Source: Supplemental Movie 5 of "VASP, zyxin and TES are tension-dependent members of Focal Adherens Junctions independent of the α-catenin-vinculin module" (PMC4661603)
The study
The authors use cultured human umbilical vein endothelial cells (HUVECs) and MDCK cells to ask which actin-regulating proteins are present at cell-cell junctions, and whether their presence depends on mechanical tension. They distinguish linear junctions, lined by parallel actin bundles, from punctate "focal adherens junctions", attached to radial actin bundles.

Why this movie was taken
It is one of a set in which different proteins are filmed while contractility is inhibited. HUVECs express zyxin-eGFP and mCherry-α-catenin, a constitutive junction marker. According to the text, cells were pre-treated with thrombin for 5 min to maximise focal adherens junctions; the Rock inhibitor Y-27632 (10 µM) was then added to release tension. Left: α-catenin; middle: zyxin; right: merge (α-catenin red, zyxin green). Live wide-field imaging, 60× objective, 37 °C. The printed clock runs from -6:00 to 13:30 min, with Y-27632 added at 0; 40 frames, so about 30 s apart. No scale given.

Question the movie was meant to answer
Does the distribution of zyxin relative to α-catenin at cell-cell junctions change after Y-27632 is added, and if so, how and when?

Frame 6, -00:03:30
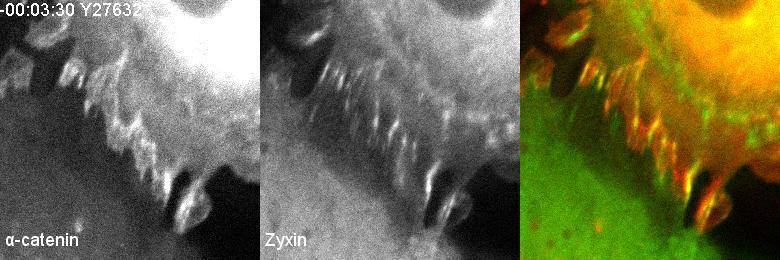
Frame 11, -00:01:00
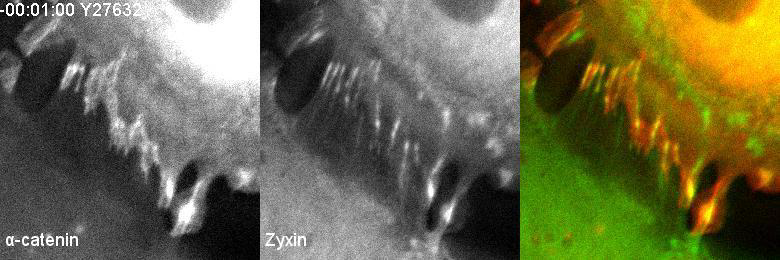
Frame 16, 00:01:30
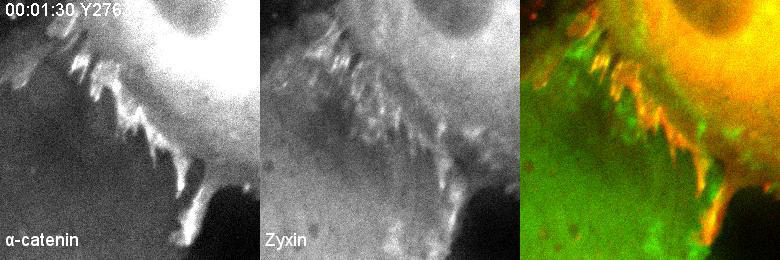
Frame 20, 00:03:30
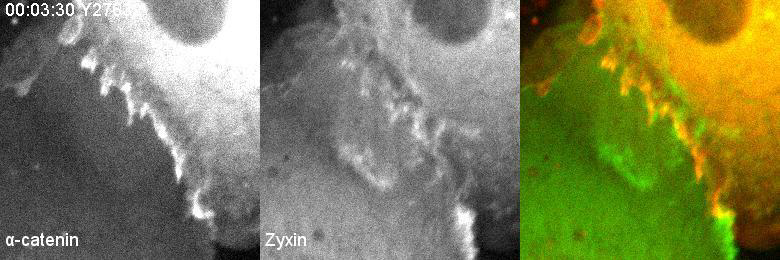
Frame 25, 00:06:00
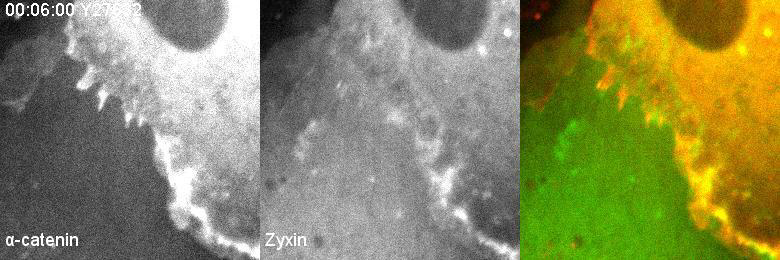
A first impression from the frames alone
Zyxin streaks break up within about 1.5 min of Rock inhibition while α-catenin stays. From -6:00 to -0:30 zyxin forms narrow streaks on the α-catenin fingers and does not decline. They weaken at 0:00 and are mostly irregular patches by 1:30, while α-catenin contrast is retained. Loss in only one channel argues against defocus or general bleaching. The inference is that loaded actin holds the junctional zyxin pool, which unbinds faster than the adhesion remodels. The weakening in the 0:00 frame suggests a very fast response or drug arrival slightly before the printed zero.

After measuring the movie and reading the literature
Zyxin quickly leaves relaxed junctions, as already published
When a drug relaxes blood-vessel cells, zyxin fades from the finger-like contacts of one filmed junction within minutes while α-catenin stays, which is what the source paper already reports and plots.

No vehicle control, force readout or second zyxin movie under Y-27632 exists here, so cause and mechanism are inferred; the zyxin loss itself is measured in one junction of one movie.

Endothelial cells under tension hold one another by finger-like contacts, and zyxin lines these fingers. The first reader saw the zyxin streaks break up within 1.5 min of ROCK inhibition while α-catenin stayed. The core is right, and it is the source paper's own result. At 1:30, 18 of 20 zyxin peaks were weaker than just before the drug (median 0.73); the same recipe before the drug gave 11 of 21 (median 0.99). α-catenin contrast was 0.34 before and 0.32 after. Blur strong enough to mimic the first zyxin drop would have cut α-catenin to 0.25; it was 0.35. VASP, TES and vinculin also fall under the drug, whereas zyxin under thrombin dips briefly and then rises.

Three parts need narrowing. First, loss at 1:30 is partial: absolute excess is down 20-27%, and about two thirds of the contrast change could come from diffuse zyxin filling the relaxing margin. Second, the patches are largely new material: α-catenin-free zyxin speckle arises beside the fingers, followed by a front that travels away at about 16 px/min. I saw such a front in 1 of 4 Y-27632 movies; VASP has moving patches, vinculin has lobes, TES has neither, so ordinary ruffling is likeliest. Third, the weakening at 0:00 says little about speed. At addition the image breaks in this and all four other movies opened, so 0:00 is probably the first frame after pipetting. The paper's averaged zyxin curve shows no drop at its addition mark.

The proposed mechanism, loaded actin holding the zyxin pool, is close to the authors' model and fits the absence of junctional zyxin in blebbistatin-treated MDCK cells. It is not shown here: 'faster unbinding' cannot be told from collapse of the bundles.

The paper states the rapid loss, shows stills of this movie and plots at least six junctions with p120 as a stable control, about half-way down 1.5 min after addition. Early zyxin release under Y-27632 was also published for focal adhesions. The finding is confirmed in outline, partial in detail, and already reported.

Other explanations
1. Handling/focus jolt: about 30% as a contributor to the 0:00 step, under 5% for the sustained decline. For: breaks in 5 of 5 movies at addition and a transient zyxin dip with thrombin. Against: blur test fails, loss continues for minutes.
2. Refilling of the lamella raises diffuse zyxin and hides streaks: real contributor (about 90%), up to two thirds of the contrast fall at 1:30; about 7% as sole cause. Against: absolute peaks also fall, final excess 5.6 against 28, and background does not account for the 0:00 step.
3. Bleaching: under 2%. Diffuse zyxin rises, pre-drug contrast steady.
4. Zyxin moves from fingers into the new α-catenin-free patches (competition): about 10%. For: they arise beside the fingers as streaks fade. Against: streaks fall at 0:00-0:30, before patches at the main row; TES falls with no such patches seen. Mass transfer not measured.
5. Off-target effect of Y-27632: about 5%. Against: blebbistatin result, Fig. S1, though other cell type, fixed.

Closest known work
PMC4661603 (source, opened): same movie, same claim, plotted for n >= 6 junctions. Left over: separation of finger fading from the α-catenin-free patches, and the break at addition.
PMC3767655 (nearest other paper, opened): Y-27632 in HeLa cells; zyxin and VASP leave focal adhesions first (tau 7-8 min), before talin, paxillin, vinculin. Same early release; differs in integrin adhesions and slower rate.
PMC4947187 (opened): HUVEC FAJs, α-catenin-mCherry, Y-27632, 30 s frames, but pacsin2; zyxin not found.
PMC3749209 (opened for drug keywords, no match; abstract): LIM domains target zyxin to strained stress fibres.
PMC11118565 (abstract only): zyxin binds tensed F-actin in vitro.
PMC3080874 (abstract only): dorsal-ruffle waves insensitive to myosin II inhibition, in fibroblasts.
PMC4320108 (opened): local lamellipodia in endothelial monolayers; the passages returned had nothing on zyxin.

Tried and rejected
Defocus as cause: rejected by the blur test. Background rise as sole cause: rejected, but accepted as a large contributor. Phase correlation missed the jump at frame 13; exhaustive shift found it. Pure stage shift rejected for the main movie (31.6 to 19.9 against 8.6 before) but it explains most of the jump for TES (57.7 to 16.7) and vinculin (24.8 to 11.3). Raw zyxin/α-catenin ratio dropped because diffuse background dominates. My earlier statement of a pre-drug decline was weakened: forward tracking does not show it. Movie 2 is not a vehicle control: the field shifts and thrombin raises zyxin. Vinculin relative contrast is noisy, so absolute excess was used. No absolute front speed: the movie has no scale and the Fig. 4C bar would make the nucleus implausibly small (inference). Supplemental Movies 1, 3 and 8 not opened.

